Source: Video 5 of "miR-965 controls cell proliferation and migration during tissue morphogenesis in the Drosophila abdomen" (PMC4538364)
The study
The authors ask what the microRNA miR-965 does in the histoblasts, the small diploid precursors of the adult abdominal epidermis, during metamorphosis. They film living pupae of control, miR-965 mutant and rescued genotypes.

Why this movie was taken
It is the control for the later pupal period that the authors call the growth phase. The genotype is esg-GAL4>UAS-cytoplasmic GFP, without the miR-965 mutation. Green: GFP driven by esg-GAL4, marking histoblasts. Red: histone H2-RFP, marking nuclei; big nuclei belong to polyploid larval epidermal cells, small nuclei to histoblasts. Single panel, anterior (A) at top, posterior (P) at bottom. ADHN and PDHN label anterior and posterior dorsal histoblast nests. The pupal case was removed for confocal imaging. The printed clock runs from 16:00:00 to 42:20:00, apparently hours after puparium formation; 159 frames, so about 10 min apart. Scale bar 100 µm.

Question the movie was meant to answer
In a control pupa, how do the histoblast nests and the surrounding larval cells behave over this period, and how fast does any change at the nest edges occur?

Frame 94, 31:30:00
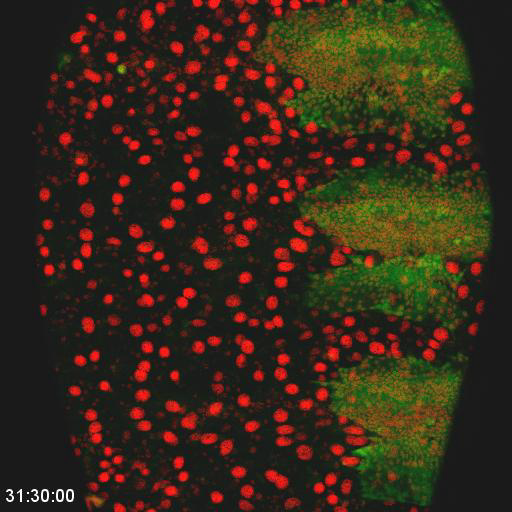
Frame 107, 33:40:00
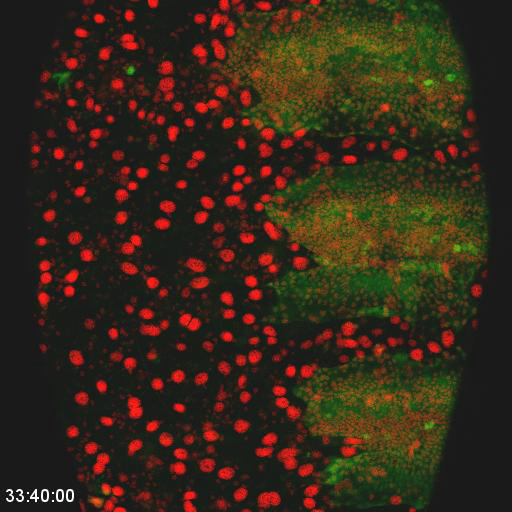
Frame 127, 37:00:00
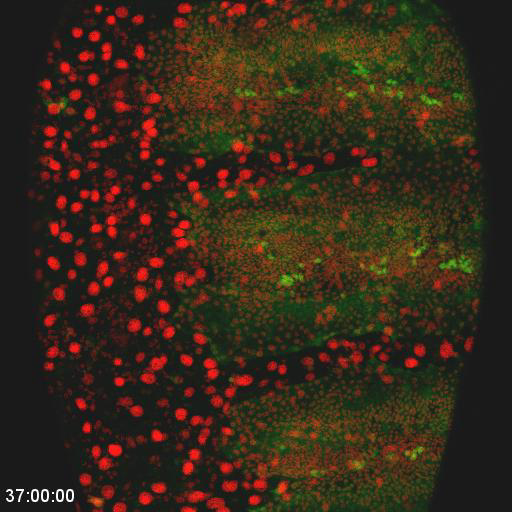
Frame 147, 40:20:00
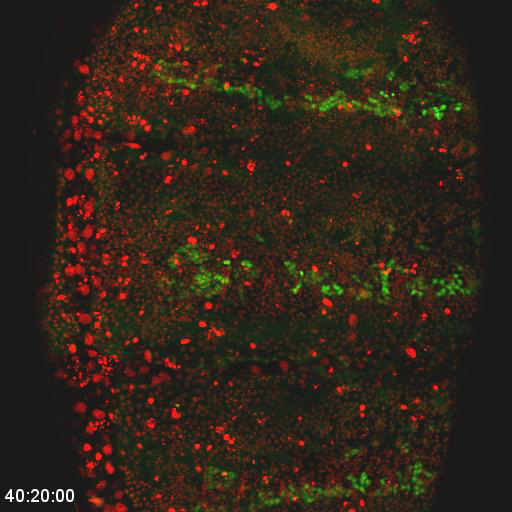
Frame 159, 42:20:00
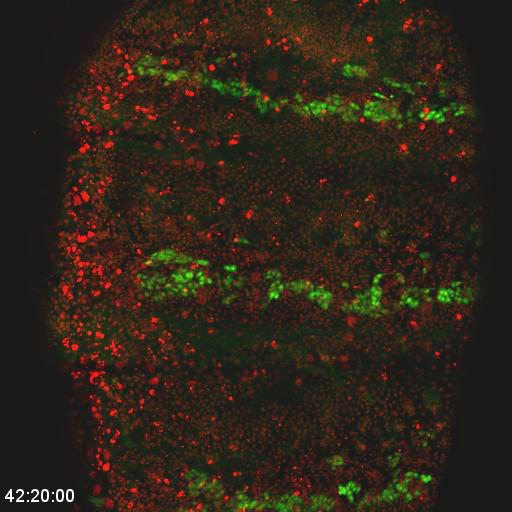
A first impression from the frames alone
Sparse GFP-bright clusters near the flank become one transverse row per segment while surrounding histoblasts dim. Frames: a few strongly GFP-positive cells appear near the flank at about 31:00. More clusters appear nearer the midline by 35:30, and by 40:00 each segment has a row. The first segment's row is nearly continuous; the second's is broken into spaced clusters. Inference: this is a separate esg-positive population, possibly adult oenocytes, that either moves toward the midline or switches on esg-GAL4 progressively in that direction. The row sharpens at the 39:20 imaging reset, which suggests it lies deeper than the histoblast nuclei. Histoblast dimming exaggerates the contrast. The background does not mention these cells.

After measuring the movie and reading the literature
Bright cells form one row per segment
As the sheet of adult skin precursors spreads over the fly pupa's abdomen and loses its green label, scattered cells within it stay or become bright, are mostly carried along with the sheet, and end as one transverse row per segment; they may be the forming adult oenocytes (fat-processing cells), but no marker tests this.

Not testable in these projections: what the cells are, how deep they lie, and why they form a row. No marker, z-stack or lineage trace exists.

What is seen. During the growth phase, histoblast nests spread dorsally and lose esg-GAL4>GFP. Against the fading sheet, sparse bright cells become visible from about 30-31 h, first near the flank, and end as one transverse row in 3 of 3 control segments. Bright peaks rise from 9, 14 and 7 at frame 100 to 51, 53 and 20 at frame 159. The imaging change at frames 141-142 adds objects, but rows already cover over half the measured width of segments 1 and 2 at frame 138. The claimed continuous-versus-broken contrast is weak: 77% against 74% coverage.

How the row arises. The first reader proposed migration toward the midline or progressive switching-on. In the control, 44 of 59 tracked bright objects stay within 0.5 px/frame of local histoblast nuclei, 12 lag and 3 outrun them. In the rescue, 61 of 79 do so, with a weaker correlation (0.75) and 10 outrunning. Transport with the sheet therefore explains most displacement, though local rearrangement remains possible. Progressive onset has partial support: segment 2 shows a significant flank-first trend (p=0.010), segments 1 and 3 do not. In the control 34 of 59 tracks brighten, but in the rescue more dim (35 of 79) than brighten (18), so retained GFP in a dimming sheet may suffice there.

Other movies. Rows form in 7 of 7 well-spreading segments across control, rescue and the single expanding mutant segment, and in 0 of 5 stalled segments of the mutant and esg>stg pupae. Viewing the mutant at low gain did not reveal a hidden row. This is an association in four pupae; stalled nests are abnormal in other ways and contain bright clumps.

Identity. Adult oenocytes are the best guess: they are described as dorsal rows under the abdominal cuticle, in bands across the midline, from pupal progenitors distinct from the larval ones. Bristle precursors fit less well but are not excluded.

In print. Figure 3B shows the rows without comment; Figure 3 supplement 1 plots edge speed only; Figure 5 supplement 2 shows no row; no text passage found discusses them. The main review was not accessible. This is probably ordinary adult oenocyte development; possibly new are the esg-GAL4 label in the forming row and its transport with the sheet.

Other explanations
(1) Independent migration from flank to midline as main cause: only 3 of 59 control tracks and 10 of 79 rescue tracks outrun the tissue by over 0.5 px/frame; 0.07. Local rearrangement into the row is possible: 12 of 59 control tracks lag. (2) Flank-to-midline wave of esg-GAL4 activation: S2 trend is significant (p=0.010), S1 and S3 are not, rescue r=-0.24 pooled over segments; 32 of 59 tracks start away from the flank, and medial positions exist only once the sheet arrives; 0.2. (3) Dimming alone unmasks a brighter subset: against it, 34 of 59 control tracks brighten; for it, more rescue tracks dim than brighten (35 vs 18 of 79); 0.25. (4) Focus or imaging reset: rows present at frame 138 and in Videos 6 and 7; 0.03 as sole cause. It fits a deeper layer but a projection cannot prove depth. (5) Sensory organ or bristle precursors: esg-GAL4 is reported in neurons; bristle-like cells in Video 11 are spread across the segment rather than in one packed row, another genotype and label; 0.15. (6) Haemocytes, fat body or debris: isolated far-left spots wander or vanish; 0.05.

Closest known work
Nearest opened: PMC10965083 (passages): adult oenocytes as dorsal rows and ventral clusters beneath the abdominal cuticle; same layout, but adults and another driver. PMC4917198 (passages): adult oenocyte bands across the midline, from a separate pupal progenitor population; no live row formation in passages read. What is left as new, if the cells are oenocytes: esg-GAL4 label in the forming rows and their transport with the sheet. Also opened: PMC10926422, larval and adult progenitors differ, no esg in passages read; PMC2672598, esg-GAL4 in histoblasts, no oenocyte passage; PMC11053112, esg-GAL4 in other tissues including neurons, no oenocyte passage; PMC10069774, adult fat body precursors spread from the ventral midline, different cells and direction. Not opened: PMC7613053, the oenocyte development review (not accessible), and the clonal oenocyte lineage work known from memory; either may already describe this.

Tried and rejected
Against my reading: brightening did not repeat in the rescue, co-motion is weaker there (r=0.75/0.63), and the S2 onset trend is significant. Rescue tracks start on bright, partly saturated nests, so some are ordinary histoblast texture; the same caution applies to part of the 59 control tracks. The 34-track bright set is selected on final brightness and is not used to claim brightening. First flow script failed and was replaced (printed list truncated; summaries). Peak counts before frame 100 rejected. PDHN-seam patch rejected. Blob size not used for identity: best sigma about 2 (GFP clusters) vs 1.5 px (nuclei) compares cytoplasm with nuclei. Cell divisions not resolvable.

